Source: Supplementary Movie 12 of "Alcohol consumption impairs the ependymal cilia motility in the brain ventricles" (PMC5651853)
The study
The authors film motile cilia of ependymal cells lining the brain ventricles in fresh, live brain slices, sort them into three types by beating frequency and beating angle, and test what ethanol does, on mouse slices and in rats dosed by oral gavage.

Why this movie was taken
The printed label reads "3rdV_Type II_Control", so it appears to be the third-ventricle control for type II cilia, from a two-month-old Wistar rat given water by gavage for seven days. The legend for Movie 12 instead describes type I cilia after ethanol; the label fits the Movie 13 legend, so the numbering is uncertain. Single panel, greyscale differential interference contrast (DIC), no fluorescent marker; 60x oil objective in the methods. The stated capture rate is 200 frames per second; the file has 200 frames. The printed clock runs from 00:00 to 00:31, unit not given, and does not obviously match that rate. No scale bar.

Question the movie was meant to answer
How do cilia assigned to type II move in the third ventricle of a water-treated rat, as a reference for ethanol-treated rats?

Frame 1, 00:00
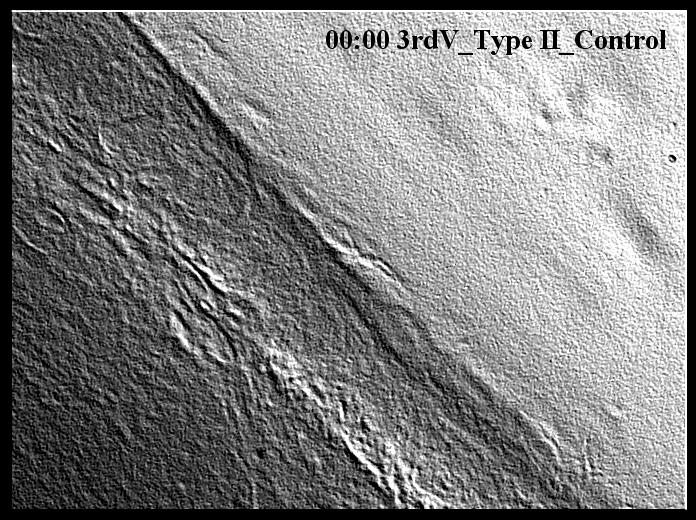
The ependyma, the ciliated epithelium lining the third ventricle, most likely forms the long edge crossing this live slice, with tissue on one side and the fluid-filled ventricular space on the other. Fine, slanted processes project from that edge in a few places, most clearly midway along it and again farther down, and these are probably tufts of motile cilia. The coarse, fibrous strip deeper in the tissue may mark the base of the ependymal layer or the neuropil beneath it; without a marker I can't tell.

In motile cilia generally, axonemal dynein uses ATP to slide neighbouring microtubule doublets, and the axoneme's restraints turn that sliding into bending. Repeated asymmetric strokes by many cilia move cerebrospinal fluid along the wall. The authors define ciliary types by beat frequency and angle, so this water-treated rat apparently supplies the type II baseline against which ethanol's effect is judged.

At this moment the wall looks continuous and the tufts are in place, but one still frame cannot show whether they are beating, how fast, or through what angle. A small, round particle and blurred material lie in the ventricular space, well away from the wall. If the particle moves, it could report local flow, though drift of the bath would have to be excluded.

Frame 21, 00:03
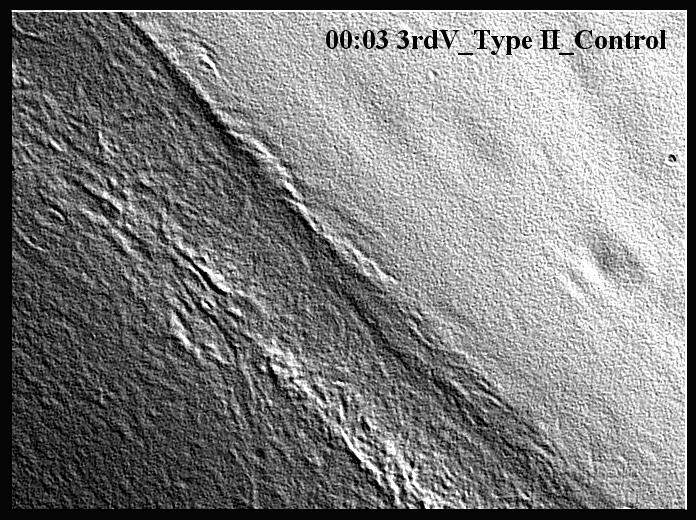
The ependymal cilia are beating: between successive moments the fringe along the ventricular wall repeatedly changes shape while the fibrous tissue behind it holds still, so slice drift cannot explain the change. Arched processes stand off the upper wall, then elsewhere lie nearly flat, and neighbouring stretches differ at any one instant. That points to cilia out of phase, possibly a metachronal wave, though I can't follow one passing. My earlier note put cilia in only a few places; they line much more of this wall.

Fluid is also moving in the ventricular space. Out-of-focus material passes in successive pieces, roughly along the wall toward its lower end and slightly away from it. Ciliary pumping probably contributes, but bath flow could do the same. The small round particle stays fixed, so it is probably stuck to glass or optics and cannot report flow.

The middle fringe tends to return to a similar posture after 4, 7 to 8, 11 and 15 frames, one beat about every 3.7 frames. If these are consecutive frames at the stated 200 per second, that is roughly 54 Hz, inside the authors' 30 to 60 Hz type II band. The printed clock cannot confirm that rate, and beating angle can't be read.

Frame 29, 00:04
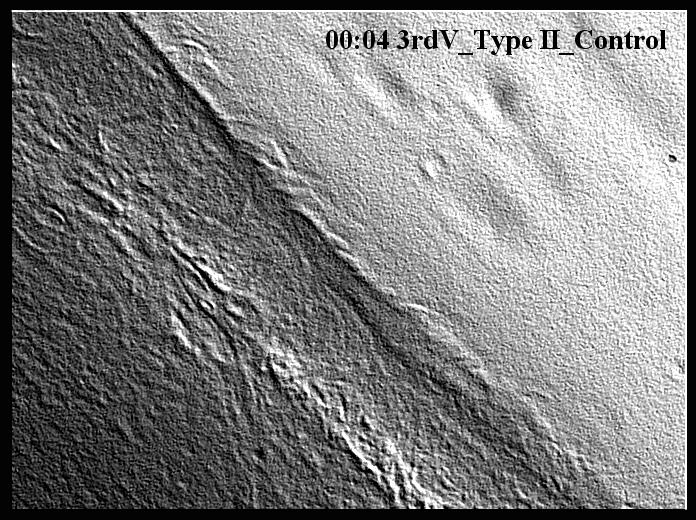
The ependymal cilia keep beating, and fluid on their side of the wall keeps streaming toward its lower end. Small, sharply focused particles, probably debris, now give a better flow report than the blurred material: several appear at successive positions down the ventricular space, and one that enters near the upper wall is well along it within very few frames. The out-of-focus pieces drift the same way but much more slowly. Fluid in the plane of the beating cilia therefore probably moves faster than fluid above or below it, which favours ciliary pumping over uniform bath flow, though shear within a bath current could also produce it.

Raised cilia appear progressively farther down the middle of the wall, then stand up again near the starting region. That order could be a metachronal wave, in which neighbouring cilia beat with a small phase lag. With fewer than four frames per beat, however, a raised patch seen next may belong to a different crest, so the frames don't tell whether such a wave would run with the flow or against it.

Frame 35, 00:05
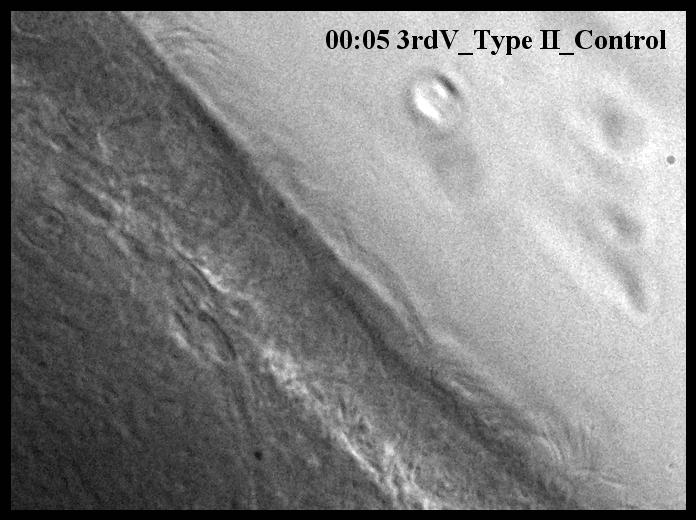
The beating ependymal cilia sit beside the fastest fluid, which strengthens the case that they are driving it. Three out-of-focus pieces travel down the ventricular space together, and their speeds rank by distance from the wall: the nearest moves fastest, the farthest slowest, and the nearer two overtake the outermost one. A bath current would normally slow toward a stationary wall, whereas cilia drag fluid along from the wall outward. Different depths could still contribute. I should correct my last note: blurred pieces are not all slow, since the middle one nearly keeps pace with a sharp particle beside it.

A larger, round, refractile body also arrives and is carried the same way. It may be a loose cell, perhaps an erythrocyte, or a bubble.

Along the wall, neighbouring cilia remain out of phase. In the current frame, whose softer contrast is a processing change, long cilia arch over the middle wall while others fan upright lower down. I cannot confirm the metachronal wave's direction from this interval.

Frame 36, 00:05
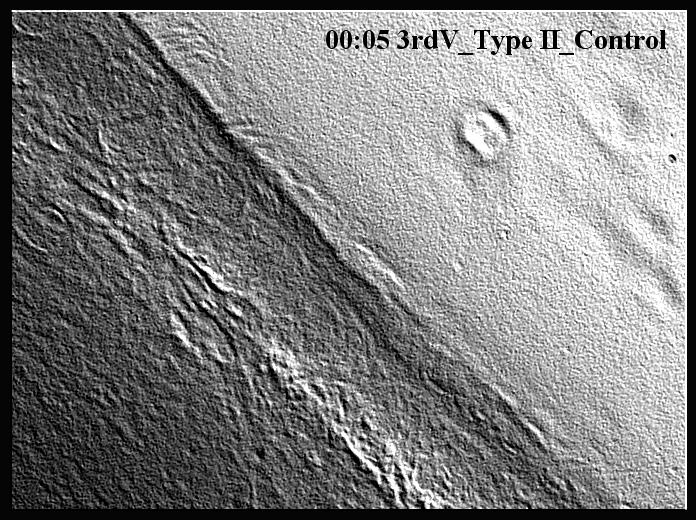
The ependymal cilia have moved to another part of their stroke while the fluid beside them keeps moving. The fan that stood upright along the lower wall now lies close to the surface, the long arch over the middle wall has shrunk to a short raised stretch, and slanted cilia project from the upper wall. Neighbouring groups therefore still differ in phase, although the change in contrast may hide the finest cilia.

The round refractile body is carried down the ventricular space and away from the wall, farther than the blurred pieces beyond it. Those appear to move more directly away from the wall, and the outermost may even be turning back, if it is the same piece. That refines my earlier picture of flow mainly parallel to the wall. Fluid driven along the wall may be curling outward into a return eddy, as expected when cilia pump within a confined chamber, but differing depths or a bath current could also bend these paths.

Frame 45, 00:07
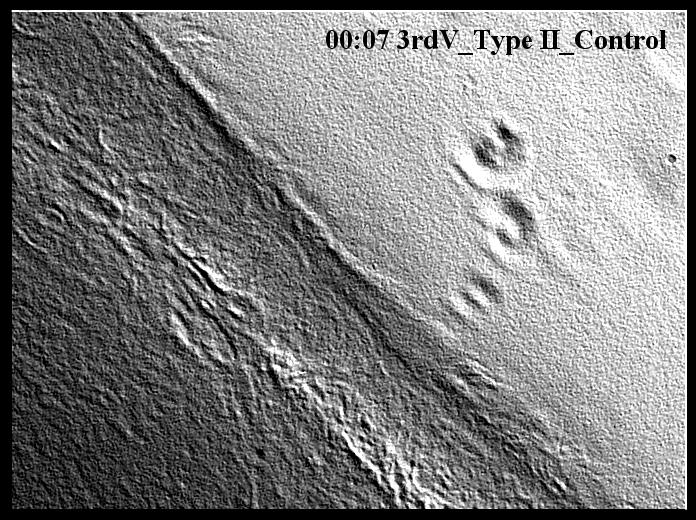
The ependymal cilia keep the adjacent fluid moving steadily, and that fluid is sheared. A group of refractile bodies, probably loose cells or debris, enters beside the upper wall in a loose clump, and as it travels down the ventricular space the clump opens into a staggered chain: the body nearest the wall leads and the outermost lags. This again puts the fastest flow toward the cilia, as expected if they drive it, although the bodies may lie at different depths.

The earlier round body left downstream on a path increasingly parallel to the wall, so it did not join a return eddy. Farther out, blurred pieces move away from the wall and bend slightly back upstream, so recirculation there remains plausible, with bath flow still an alternative.

Cilia along the middle wall rose and have now flattened, while a tuft lower down stands raised. Beating therefore continues out of phase, but these samples don't settle the wave's direction.

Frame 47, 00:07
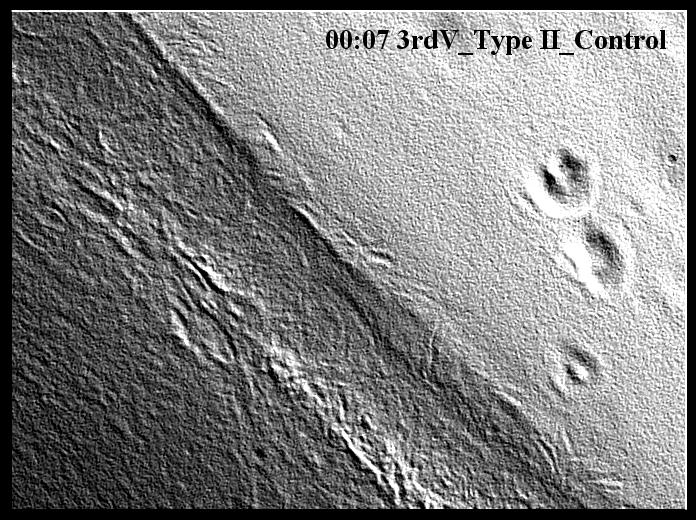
The ependymal cilia keep a steep velocity gradient in the ventricular fluid, and this interval shows it again with the same three bodies. The one nearest the wall travels farthest, the middle one less, and the outermost, which may be two overlapping cells, least, so the chain stretches further. All three also move away from the wall, the outer two at a steeper angle than the inner one. Fluid therefore diverges from the wall as it runs downstream, probably because fluid pumped along it must turn outward into the confined bath. None of these bodies turns back, so a closed eddy remains unproven, and bath flow or differing depths could contribute.

At the wall, raised cilia now stand in several separate groups, with flatter stretches between them, where the middle wall was nearly smooth before. Such spacing fits metachronal beating. Raised cilia appear progressively farther down the lower wall, but groups higher up show no clear matching shift, so the wave's direction stays open.

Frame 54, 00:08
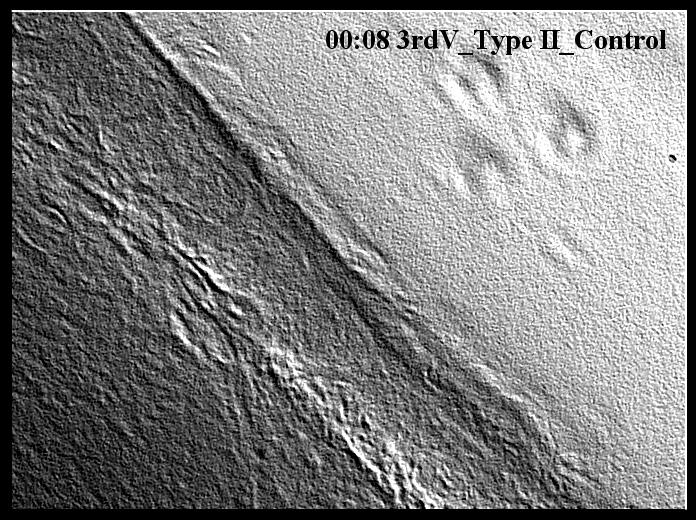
The ependymal cilia keep beating beside a current that carries one group of bodies out and brings in another, which repeats the shear test. A small blurred piece nearer the wall runs almost parallel to it and overtakes a larger body farther out, covering roughly three times the distance per frame. The larger body drifts more slowly and angles away from the wall. Faster flow toward the cilia again fits ciliary pumping, though all these newcomers are out of focus and may lie at different depths.

The departing outer body bends away from the wall before leaving, and the inner one also angles outward as it blurs. Fluid may therefore be turning outward and in depth, but it isn't seen returning upstream.

Along the middle wall, separate raised groups have given way to a more continuous, swept fringe, and the lower upright tuft is gone. Upper-wall cilia change between curved and straighter shapes, consistent with repeated strokes; wave direction remains unresolved.

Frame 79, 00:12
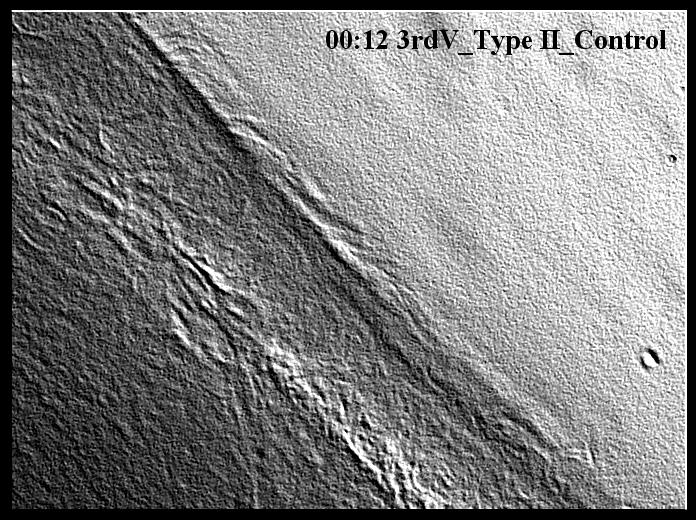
The ependymal cilia keep driving a fast layer of fluid beside the wall, and this interval gives the widest speed comparison so far. A small refractile body enters sharply focused just beyond the upper cilia and, if it is the same one, now lies far down the ventricular space. Over a similar interval it covers about twice the distance of a larger body farther out, which itself outpaces blurred pieces beyond it. The fastest body shares the cilia's focal plane, as expected if they supply the thrust, although the slower ones may lie at other depths.

Inner bodies diverge only slightly from the wall, whereas the outer cluster turns more steeply away as it leaves. Two bodies also sharpen as they travel, so the flow has a depth component. No closed eddy is seen.

The middle fringe flattened until the wall looked almost smooth, then rose again in separate groups, while curved upper cilia kept changing shape. The cilia thus repeat a locally coordinated, out-of-phase beat, but wave direction stays unresolved.

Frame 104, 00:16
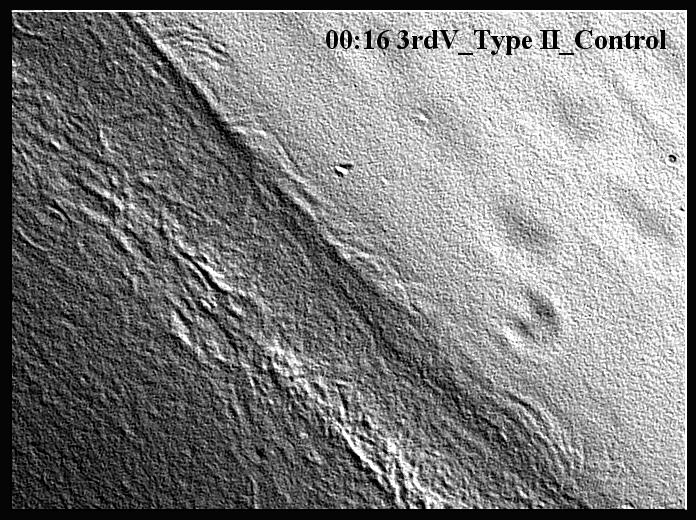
The ependymal cilia keep the ventricular fluid moving downstream, but this interval qualifies my ranking of speed by distance from the wall. A sharply focused refractile body and a larger, blurred one follow similar paths. The sharp one is modestly faster although no nearer the wall, so depth also matters, and the fastest fluid may lie near the cilia's own focal plane. Distance still counts, however: later a body drifting close to the lower-middle wall covers about twice the distance per frame of one farther out. The sharp and the larger body both angle outward, and the larger one steepens until it heads about halfway between along the wall and directly away from it. That supports outward turning of the stream but shows no return upstream.

At the wall, the long middle fringe shortens and flattens, while one stretch keeps rising at nearly the same place. Lower down, long cilia now arch side by side with similar curvature, probably a tuft whose cilia are at nearly the same stroke phase. Coordination thus looks tighter within tufts than between them; no travelling wave can be followed here.

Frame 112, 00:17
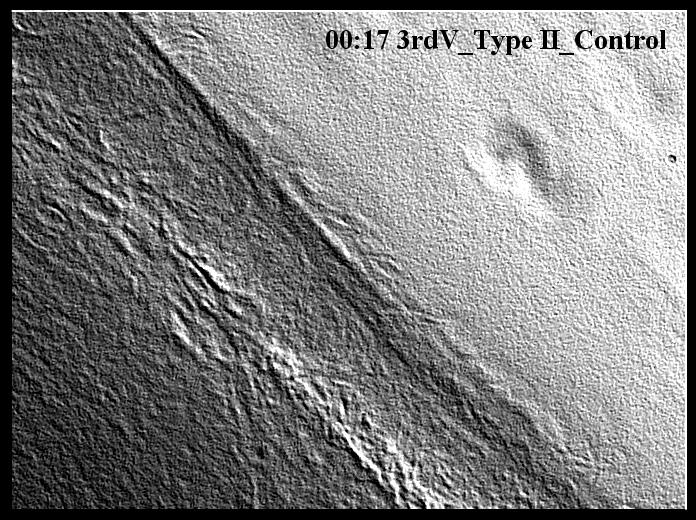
The ependymal cilia keep driving the adjacent fluid, which restores part of the speed ranking while keeping depth in play. A small refractile body close to the wall, if matched correctly, covers about three times the distance of the larger paired body farther out and runs nearly parallel to the wall. A small body still farther out also seems to outpace that pair, however, so distance from the wall alone cannot set the speed. The pair and the blurred piece beyond it angle steeply outward as they leave, without returning upstream.

A new body, perhaps clumped cells or debris, drifts in blurred and gains contrast as it goes downstream. It is probably rising or sinking toward the focal plane, more evidence that the flow has a depth component.

The lower tuft drops from its arch, partly rises again, then lies low, while the middle fringe breaks into several spaced, slanted groups. Upper cilia alternate between curved and straighter forms. Beating therefore continues out of phase along the wall, with no travelling wave that I can follow.

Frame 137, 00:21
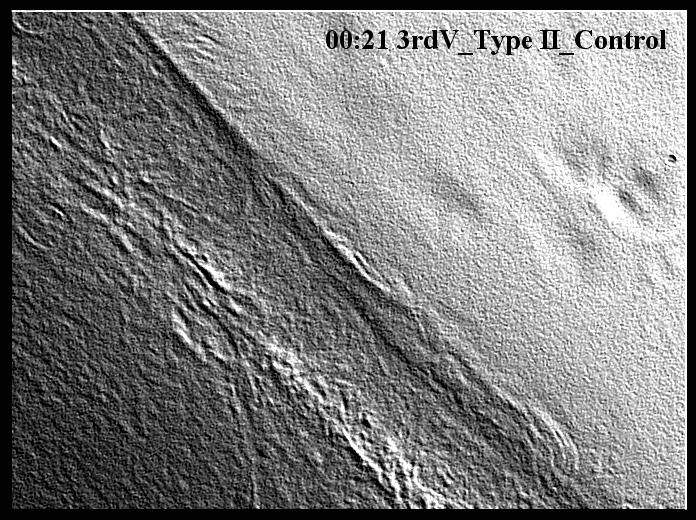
The ependymal cilia keep the fluid streaming along the wall, but bodies crossing nearly the same place now move at different speeds. A loose body that sharpens as it travels takes a faster path, closer to parallel with the wall, than the blurred one just ahead of it. Later a sharp round body is followed along almost the same track by a slightly slower one. Distance from the wall cannot explain these pairs, so depth probably does, though unsteady pumping is possible. A blurred body on the wall side also seems to draw level with the sharp round one, if I matched it correctly, so being in focus does not always mean being fastest. The stream still bends outward, without visible return.

The lower tuft stands out long, shortens, then again arches as parallel curved cilia, a posture seen before. Such recurrence fits a stereotyped stroke shared within the tuft. The middle fringe meanwhile goes from slanted groups to mostly flattened against the wall, so timing still differs between tufts. Its posture still tends to recur after 4, 7 and 11 frames, the same beat period as at the start, so the middle cilia have neither sped up nor slowed noticeably.

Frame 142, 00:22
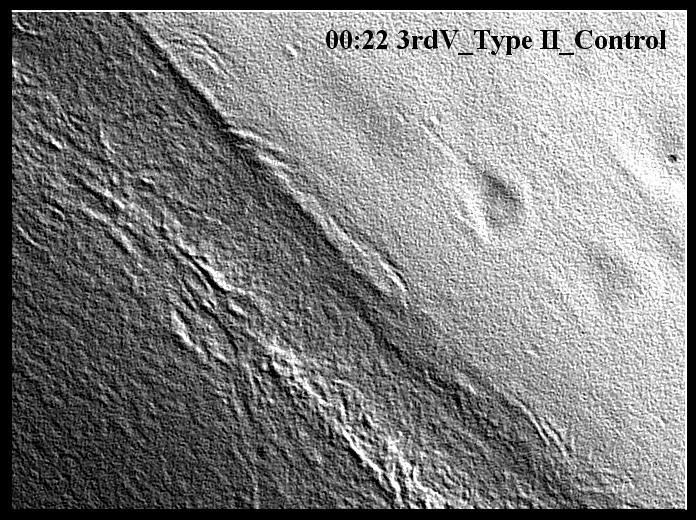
The ependymal cilia again raise successive stretches of the middle wall in order. A long arch rises on the upper-middle wall, raised stretches then appear progressively farther down, and slanted cilia stand up again near the starting site, which was smooth before. A metachronal wave running downstream, each patch lagging its upstream neighbour, would look like this. But the cycle takes fewer than four frames, so each crest must be matched across a large jump, and matching it to the next crest upstream is about as good. The order is real; the wave's direction stays open. The lower tuft drops from its arch and fans outward nearer the surface, so it remains out of step with the middle wall.

The fluid bends outward in a consistent region. A blurred piece first runs parallel to the wall, then turns away from it and seems to slow, while the cluster farther out leaves almost without downstream progress. Behind them a newcomer gains contrast and still runs nearly parallel to the wall, upstream of the bend. That suggests a fairly steady flow shaped by the chamber, though bath flow could contribute.

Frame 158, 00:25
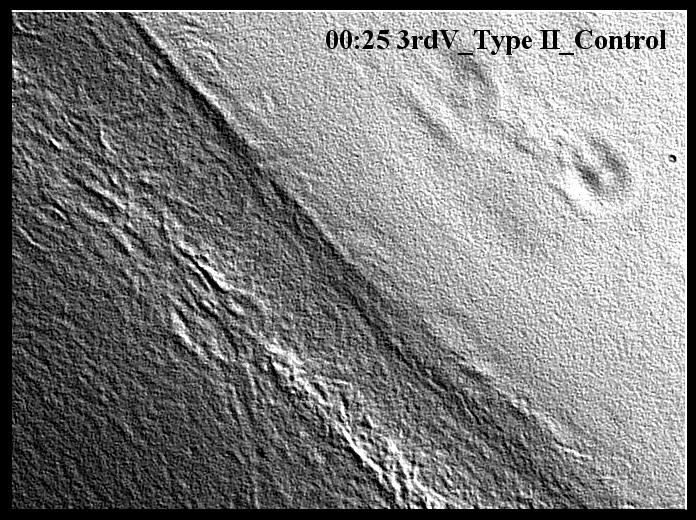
The ependymal cilia repeat the earlier sequence: a long arch lifts over the upper-middle wall, raised cilia next stand farther down, and finally only faint slanted cilia remain on the lower wall while the stretch above lies almost smooth. The repetition shows that the middle fringe cycles through the same postures. It does not settle whether a metachronal wave runs with the flow, because the same sampling interval would reproduce the same apparent direction each time. The lower tuft again arches out and then lies low, partly out of step with the middle wall.

In the fluid, a sharp round body overtakes a blurred one even though it finishes farther from the wall. A smaller sharp body then travels faster still, about twice as fast as a blurred piece that crosses the field at a similar distance from the wall. This favours a fast layer near the cilia's focal plane over a simple ranking by distance from the wall. Sharp and blurred bodies alike run parallel to the wall first, then most bend outward, with no visible return upstream. Bath flow could still contribute.

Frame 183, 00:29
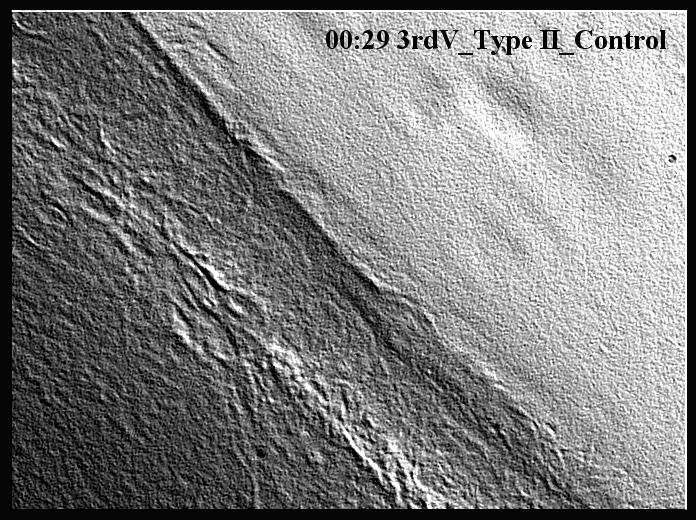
The ependymal cilia keep the nearby fluid moving fast enough to carry whole clumps, and one clump gives a new sign of shear. A cluster of refractile bodies, probably loose cells, comes into focus as it sweeps downstream, covering nearly three times the distance per frame that a blurred body farther out covered. As it travels it turns steadily in one direction, by roughly 100 degrees within six frames: it starts nearer to parallel with the wall, passes through perpendicular, and keeps turning. The end nearer the wall swings from trailing to leading, which is the sense expected if fluid closer to the cilia runs faster. Because the turn is continuous and its largest cell can be followed through it, a mere change of outline with focus cannot explain it, though free tumbling could add to it. The blurred bodies again bend outward as they leave.

On the almost smooth wall, raised cilia appear midway, extend into a long arch, then break into shorter groups as another group rises upstream. Raised cilia keep reappearing at nearly the same mid-wall site, so this interval shows repeated beating in place rather than a clean travelling wave. Tufts still beat out of phase.

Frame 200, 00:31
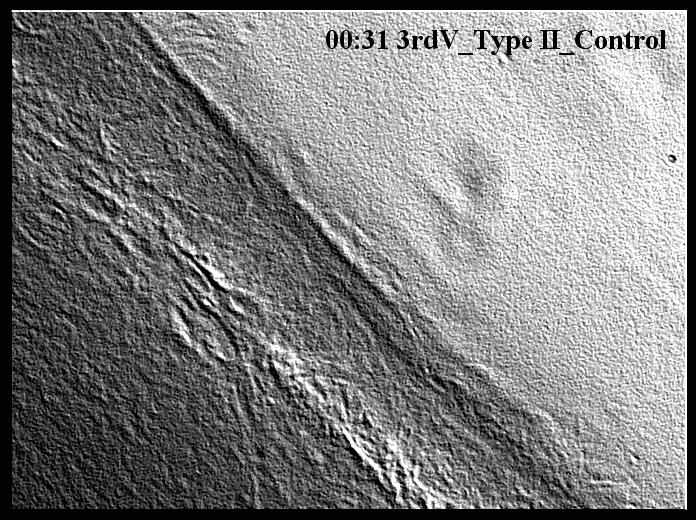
The ependymal cilia are still beating at the end of the clip, and the stream beside them carries another group of refractile bodies, probably loose cells, downstream. The bodies sharpen into rounded outlines as they travel, then blur again near the edge of view, so they cross the focal plane. If matched correctly, the body on the wall side moves several times faster than the faint piece farthest out. It also turns more directly away from the wall as it leaves, repeating the shear and outward bend. New blurred bodies follow, with no visible return upstream.

A raised group on the upper-middle wall seems to reappear progressively lower while the wall behind it flattens, then a long arch lifts over the middle stretch. The direction of any wave remains open, since mid-wall cilia also rise repeatedly in place. The lower tuft arches and drops on its own timing, while upper cilia stay fanned and curved.

Across the whole clip the middle fringe has kept one rhythm, a beat every 3.7 frames, while the lower wall carries weaker rhythms of about 4.8 and 3.2 frames. At 200 frames per second these would be about 55, 42 and 62 Hz, mostly within the type II band. Tufts that beat at different rates cannot hold a fixed phase, which helps explain why they look out of step. Bath flow remains possible, and beating angle remains unmeasured.

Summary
Ependymal cells line the third ventricle with motile cilia. In such cilia, dynein slides axonemal microtubules to bend the shaft, and asymmetric strokes push fluid along the wall. Here the cilia beat from the first frames to the last, changing posture while the tissue behind them barely drifts. The middle fringe alternates between raised groups, long arches and near flatness about once every 3.7 frames, and holds that rhythm throughout. The lower wall shows weaker rhythms of about 4.8 and 3.2 frames; its tuft arches as parallel cilia at 00:16 and 00:21. Adjacent fluid carries debris and probable loose cells downstream. Bodies nearer the wall often travel faster (00:05–00:12), later pairs (00:16–00:25) show that depth matters too, and a clump turning by about 100 degrees at 00:27–00:28 fits shear with the faster side toward the cilia. The stream runs along the wall, then bends outward, with no proven return eddy. Ciliary pumping is a likely driver, but bath flow was not excluded. I saw no progressive loss of beating.

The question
This movie answers the question in large part for frequency and not for angle. If the frames are consecutive at the stated 200 per second, the middle cilia beat at about 55 Hz, the upper wall at about 56 to 62 Hz, and the lower wall at about 42 and 62 Hz, mostly inside the authors' 30 to 60 Hz type II band. Published control rat ependyma beat at 38 ± 9 Hz (PMC3555704), so these values are somewhat high but comparable. Two cautions apply. The printed clock does not match 200 frames per second, and undersampling could fold a faster beat into this range. The same reading of the authors' type III clip gives peaks from 26 to 58 Hz against their 30 Hz limit, so absolute values need verified timing. Strokes are too coarsely sampled for beating angle. The neighbouring file, numbered Movie 13, prints a third-ventricle type I ethanol label, so the two files appear to be swapped and this label is probably right. One control clip cannot show an ethanol effect or animal-to-animal variation.

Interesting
First, neighbouring stretches beat at different rates, so they cannot hold a fixed phase with one another. I am confident of the middle rhythm and moderately confident of the weaker lower ones. Each rate might belong to one cell or a small patch of coupled cells; membrane and basal-body labels with frequency mapping would test it.

Second, a metachronal wave may exist, but its direction is unresolved. Raised cilia appear farther downstream in successive frames at 00:22, 00:24 and 00:31. Yet the middle fringe's shared rhythm is nearly in step along its length, with only a small lag downstream, and on the lower wall the shortest frame-to-frame match runs against the flow. Recording several times faster would settle it.

Third, the fastest debris travels several times the height of the ciliary fringe in one apparent beat. That seems a lot for cilia alone, so bath flow may add to the pumping, or the true beat may be faster than it looks. The stream's outward bend, seen throughout, could come from chamber shape, wall curvature or local pumping. Three-dimensional bead tracking, with perfusion off and cilia reversibly stopped, would separate these.

